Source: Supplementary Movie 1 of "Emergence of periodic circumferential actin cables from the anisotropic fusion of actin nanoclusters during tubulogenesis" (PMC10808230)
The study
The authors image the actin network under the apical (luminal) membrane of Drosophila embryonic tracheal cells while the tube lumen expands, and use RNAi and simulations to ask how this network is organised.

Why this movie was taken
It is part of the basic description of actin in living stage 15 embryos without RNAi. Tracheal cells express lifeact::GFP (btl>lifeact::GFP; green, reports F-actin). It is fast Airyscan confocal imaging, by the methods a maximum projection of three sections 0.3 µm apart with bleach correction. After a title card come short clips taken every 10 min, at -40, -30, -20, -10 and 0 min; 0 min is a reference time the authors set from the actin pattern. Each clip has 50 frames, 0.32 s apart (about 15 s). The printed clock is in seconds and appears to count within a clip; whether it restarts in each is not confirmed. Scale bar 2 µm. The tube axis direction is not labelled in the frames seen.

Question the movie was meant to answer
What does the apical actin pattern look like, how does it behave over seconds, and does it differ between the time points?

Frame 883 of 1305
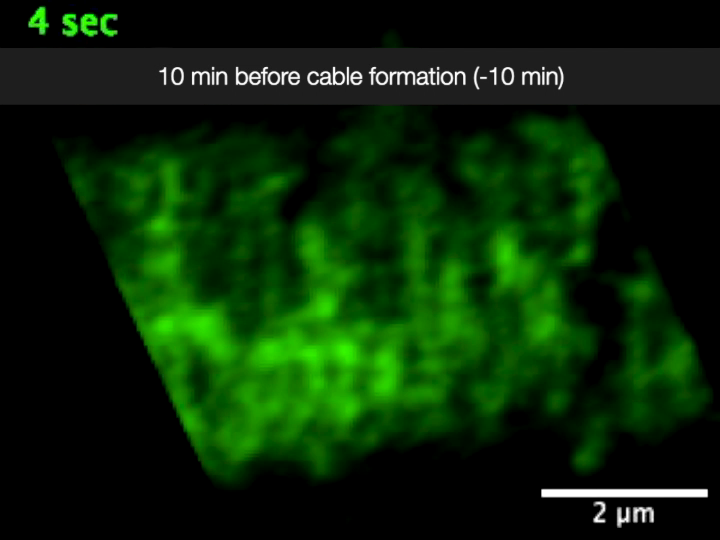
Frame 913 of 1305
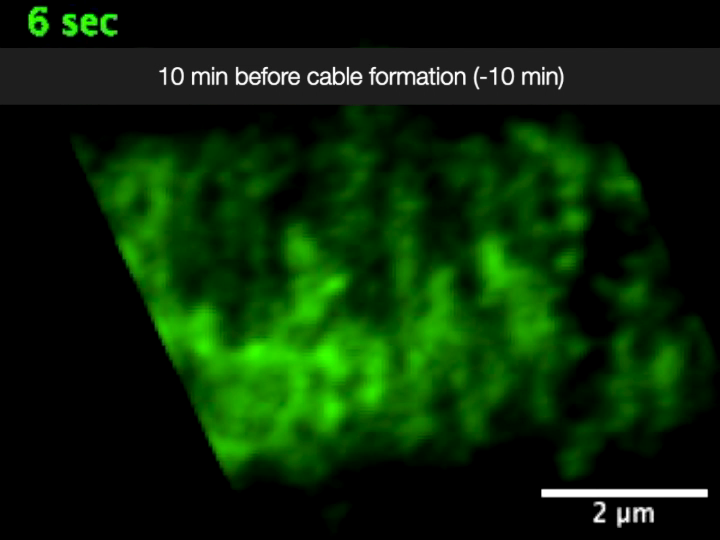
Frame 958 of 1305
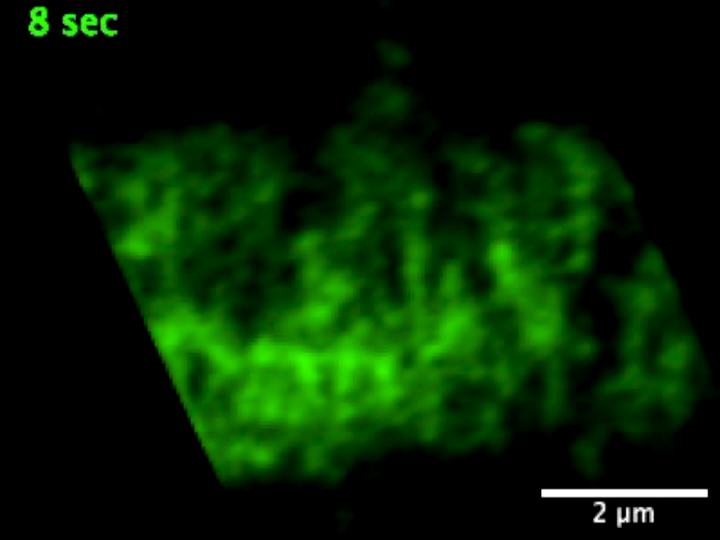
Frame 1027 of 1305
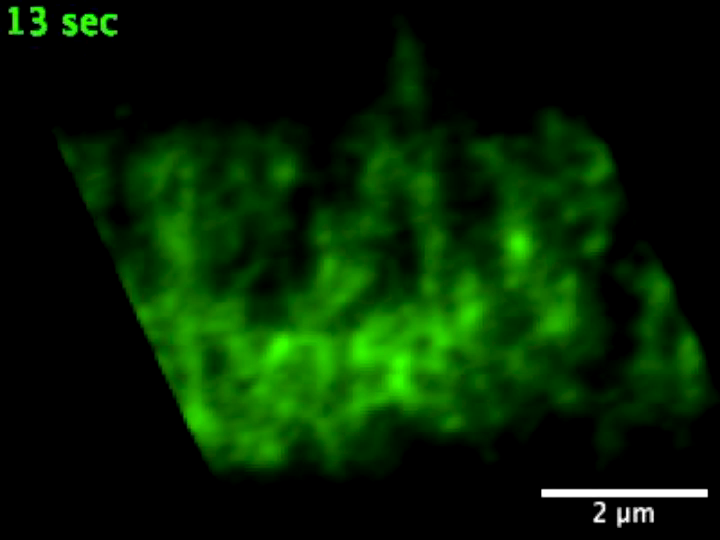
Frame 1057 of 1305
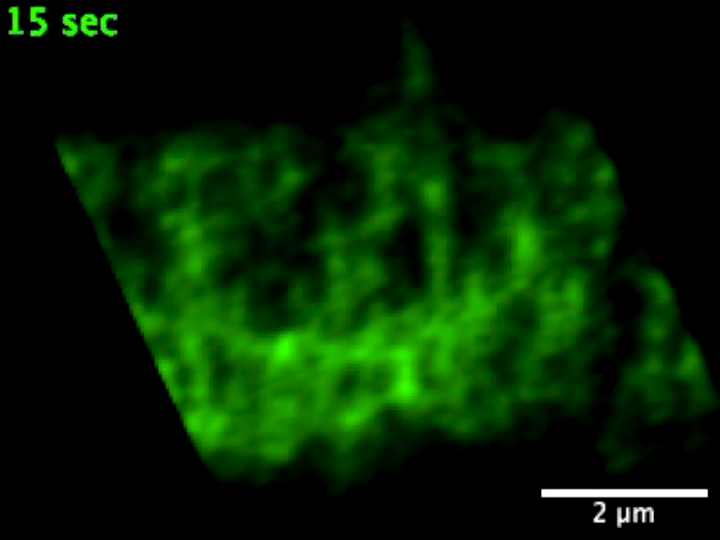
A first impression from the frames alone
Clusters join along the cable direction while the spacing between neighbouring lines is kept. Seen: at -10 min, beads in the slanted streak and in the line near one end join and separate along their own axis. At 0 min, the central line goes from two segments at 10 s to a fairly even streak about 1.8 µm long at 15 s, while the actin-poor gaps beside it stay open. Sideways joining is rarer, though hooked links and one kinked, off-axis bridge occur. Inference: cables may arise because fusion or bridging is directionally biased, which would turn random clustering into a periodic array. This differs from -40 and -30 min, where joining gave a compact focus and a branched aggregate. Growth along a pre-existing faint track would look similar.

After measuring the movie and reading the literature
Actin clusters join lengthwise into tracheal cables
In one fly airway movie, tiny actin clumps join about equally often in both directions, but joins that run around the tube last longer on average as evenly spaced hoops appear, which is already the source paper's main result.

As the fly trachea widens, actin under the luminal membrane changes from scattered clusters to evenly spaced hoops. The first reader proposed that directionally biased joining turns clusters into the array. That is the source paper's own conclusion, stated in its title and plotted in Fig. 2b. I checked what this movie shows and where the reader's wording departs from it.

First, what went against the claim. Sideways joins are not rarer. With the paper's method re-implemented and drift corrected, there were 88 circumferential and 75 longitudinal joins at 0 min, 66 and 75 at -10 min, and 34 and 39 inside the central array. The paper's own counts agree (103 vs 92; 74 vs 110). And the longer life of circumferential joins at 0 min did not exceed what an aligned texture gives: 6 of 30 randomised movies with the same power spectrum matched or beat it, and 3 of 12 after drift correction. That control is weak, detecting a planted bias in only 2 of 6 trials.

What holds is persistence. At 0 min circumferential joins averaged 2.15 frames against 1.33. Most joins in either direction vanish at once; the difference is a tail, 22% against 8% lasting three frames or more. This is one clip, and only the 0 min result was stable to cropping and drift correction. Movies 2 and 3 lean the same way without significance and may be crops of the same recordings.

The central line does lengthen, from 0.7-0.9 µm to as much as 1.85 µm, but intermittently: it reached 1.5 µm in 8 of 49 frames, 6 of them in the last 11. It outshone its gaps in 49 of 49 frames along all three parts, its upper part brightening in place. This one line mainly strengthened on an existing faint track, as the reader had allowed. Three of three intervals on one side stayed near 0.41-0.52 µm, while the one on the other side widened; the paper gives about 0.45 µm across 294 cables.

Cause is untested here. The paper's RNAi data are the best evidence that the bias is more than texture: in zasp52 RNAi and myosin II DN, longer circumferential joins persist although regular cables fail, and in DAAM RNAi the bias is lost.

Verdict: real in outline and already reported with better data. The correction is that direction affects how long joins last, not how often they form. What remains is a modest methodological question: applying a chance control for aligned texture to all the authors' embryos, including mutants without cables. I found no such control in the paper by keyword search.

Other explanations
1. Brightening of an existing faint track. FOR: line above gaps in 49 of 49 frames in all 3 parts, upper part brightening in place. AGAINST: 5 of 6 joins in that strip run along it and last 5.2 frames on average, so joining also occurs; and it does not explain how tracks first arise. About 70% for this one line; no other line was measured this way.
2. Duration bias as a consequence of aligned, persistent texture. FOR: 6 of 30 and 3 of 12 surrogates reach the real ratio; shuffled frames still give 1.25 against the real 1.67. AGAINST: shuffling does lower the ratio; the zasp52 RNAi and myosin II DN results; low power (2 of 6 planted cases). About 40% as the main source in this clip. Not exclusive of the authors' view, since aligned correlations could result from fusion.
3. Bias in how often joins START in one direction (the first reader's wording). AGAINST: 88 vs 75 at 0 min and 66 vs 75 at -10 min here; 103 vs 92 and 74 vs 110 in the paper. About 10%.
4. Imaging artefact. Drift correction leaves the 0 min result but alters -40 and -30 min. About 5% for 0 min. Maximum projection merging clusters at different depths was not testable.

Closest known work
PMC10808230 (opened): the same finding in the same movie, quantified with RNAi and simulation. It differs from the first reader's wording in that the reported bias is in how long joins last, while join counts are near equal at 0 min. What is left: a single-clip note that one line strengthened on an existing track, and the absence (as far as found) of a chance control.
PMC4764556 (opened, passages): tracheal actin rings and chitin ridges, mainly timing in fixed tissue; the passages read do not describe cluster-by-cluster assembly.
PMC5614989 (abstract only): fission yeast nodes coalescing into one cytokinetic ring with a force-sensitive formin; the source review file cites this kind of analogy.

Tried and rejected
Early duration bias: the first pass gave longer circumferential joins at 5 of 5 time points; edge cropping shrank -40 and -10 min; drift correction reversed -40 min and made -30 min significant. So only 0 min is stable to analysis choices. Join frequency as the source of the bias: rejected. Two segments meeting in the central line: mainly in-place brightening seen instead. Phase-randomised and frame-shuffled nulls: 0 min does not exceed the first; planted control shows low power. The hooked links and kinked bridge were seen by eye only and not scored; the reader's contrast with -40 and -30 min aggregates was not tested separately.

